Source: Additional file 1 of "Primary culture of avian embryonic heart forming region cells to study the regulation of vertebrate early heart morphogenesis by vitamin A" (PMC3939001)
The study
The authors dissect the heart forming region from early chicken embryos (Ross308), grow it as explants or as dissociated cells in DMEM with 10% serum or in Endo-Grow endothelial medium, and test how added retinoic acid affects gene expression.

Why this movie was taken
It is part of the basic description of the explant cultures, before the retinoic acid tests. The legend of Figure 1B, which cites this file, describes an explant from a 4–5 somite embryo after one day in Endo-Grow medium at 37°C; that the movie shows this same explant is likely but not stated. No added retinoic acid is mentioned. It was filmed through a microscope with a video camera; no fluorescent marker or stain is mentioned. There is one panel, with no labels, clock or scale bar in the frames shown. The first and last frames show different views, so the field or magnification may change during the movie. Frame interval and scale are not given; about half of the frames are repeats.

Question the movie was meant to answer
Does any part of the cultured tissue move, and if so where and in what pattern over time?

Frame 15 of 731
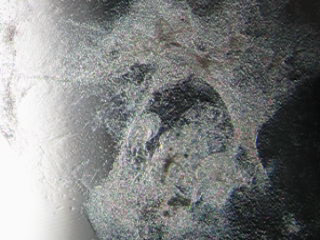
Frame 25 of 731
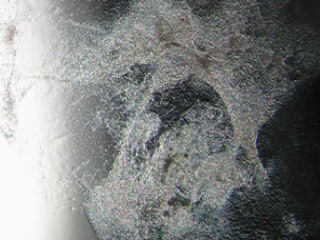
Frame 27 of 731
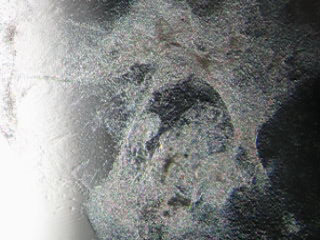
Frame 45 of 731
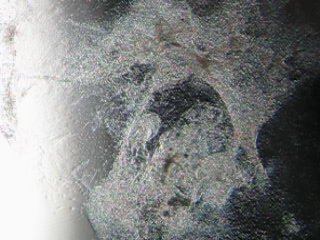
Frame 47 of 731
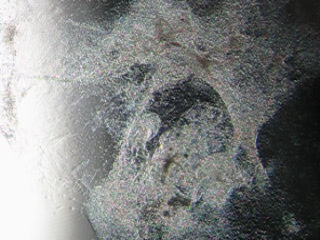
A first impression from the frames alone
The lobe drops beats in a pattern that looks like a recovery time of about 60 frames. Seen in frames (from the notes): the lobe twitches after dome beats near 15, 109, 299, 455 and 617, and stays still after those near 167, 349 and 515. The dropped beats came 50-60 frames after the previous dome beat. Measured from the lobe's own last twitch (near 121, 309 and 463), the missed responses would have fallen about 50-62 frames later. The successful twitches near 121, 463 and 627 came 100 frames or more later. One case is a harder test: the tail of a lobe twitch was seen just after the blackout, near 245-250, and the lobe still answered the beat near 299, only about 60-70 frames after that twitch began. So the limit is either sharp, near 60-65 frames, or it varies. Inference: the lobe's cells, or a weak junction leading to them, need this long to recover. Rate-dependent conduction block is known in hearts; that it occurs between two patches of a one-day explant is inferred. A slower pacemaker in the lobe, loosely drawn by the dome, could also give this pattern.

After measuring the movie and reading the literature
Cultured heart patch skips beats after short gaps
In one one-day chick heart explant, a small patch stayed still after three of seven usable beats of a larger patch, all three soon after its own last twitch, but so few beats cannot show that a recovery time is the cause.

What cannot be tested comes first. There is one explant, one movie, no pacing, no cut and no calcium signal, so the cause of the dropped beats is not shown.

What is seen is clear. The explant's largest beating area, the dome, beats irregularly, with visible onsets near frames 16, 110, 168, 302, 350, 456, 516, 620 and 726. A pale lobe across the dark channel twitched 4-12 frames after a dome beat in 5 of 5 cases where both were visible (p=0.00015 with free lag). After the dome beats at 168, 350 and 516 it did not move: at most 3% of a real twitch, by a measure that scores two twitches not used as templates at 0.84 and 1.16. These drops are real and complete.

The interval pattern is there but thin. The lobe failed 40, 46 and 52 frames after its own last twitch and answered at 60-62, 90, 146 and 156. The 60-62 value rests on a twitch whose start is hidden by the objective change, and the 52 assumes no unseen twitch while the lobe was out of view at 481-503. An answer after a skip has a long interval by construction, so only five beats are informative, and their perfect separation has a 1 in 10 chance.

A third patch above the channel, not in the reader's note, narrows the idea. It answered the beat at 168 in full while the lobe was silent, and failed with the lobe at 350. On one of two such beats, then, failure was local to the lobe.

Three measurements go against a simple relay from the dome. At beat 16 the top patch moved with the dome instead of 10-12 frames later. The lobe and top patch swap order, 2 beats against 3. The lobe's lag was not longer at its shortest answered interval. A hidden shared pacemaker, or loosely coupled rhythms, stays a serious rival at about one in three. I put interval-dependent failure at about 48%.

The paper's Figure 1B outlines the same three contractile areas, and the passages read say nothing of timing. The nearest paper I opened, PMC7552607, shows 1:2 and other partial following between joined pieces of chick heart. PMC5059139 shows separate early foci beating at one rate in mouse. What is left as new is partial following among foci that arose in one somite-stage explant. It is a new case of a known kind.

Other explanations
(1) Semi-independent pacemakers, or one hidden source feeding all patches, with 1:1 and 1:2 locking (about 33%). For: lag ~0 (top) and 4 (lobe) at beat 16; order of lobe and top patch swaps, 2 of 5 against 3 of 5 beats. Against: 0 of 5 jointly visible lobe twitches came without a dome beat 4-12 frames before; lobe intervals are very irregular. Not excluded.
(2) Intermittent failure unrelated to interval (about 16%). For: 1 in 10 by chance in the five informative beats; no lengthening of the lag. Against: all seven usable beats are ordered by interval.
(3) The lobe is excited but does not visibly contract: a sub-case of the best explanation that this movie cannot separate.
(4) Artefact: pan, focus, compression or passive tug (about 3%). Against: windows at 168 and 350 are still and sharp; the same measure finds the top patch at 181 and lobe twitches at 23 and 313. The 516 drop follows a pan but is sharp and still by 525, when an answer was due.

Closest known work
PMC7552607 (opened, passages), nearest: joined pieces of chick embryonic heart show 1:n synchronization, including 1:2, before 1:1, with entrainment delays. Same: chick, separate beating pieces, partial following. Differs: pieces of formed hearts put together.
PMC5059139 (opened, passages): in the mouse cardiac crescent, discrete foci either side of the midline beat at the same rate and calcium transients cross non-contractile tissue. Differs: mouse, intact embryo; no dropped beats in passages read.
PMC10891142 (opened, passages): simulated cells coupled only through fibroblasts follow all, some or none of the paced beats. Differs: simulation.
PMC8178324 (not opened, abstract): synchronization of cardiomyocyte clusters.
Left as new: partial following among three foci that arose in one somite-stage chick explant, seen in one movie.

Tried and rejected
Rejected: weak undetected twitches on dropped beats; passive tug, focus or pan artefact; chance alignment of lobe and dome; a hidden dome beat during the 483-495 pan; a fixed delay (lags 4-12); a path to the top patch that needs the lobe to contract (beat 168). Tested and came out against: lengthening of lag at short intervals (absent). Not computed: real time and conduction speed, as no frame rate is given. Ten literature searches gave no direct report; older optical recordings of early chick hearts may lie outside the open collection.

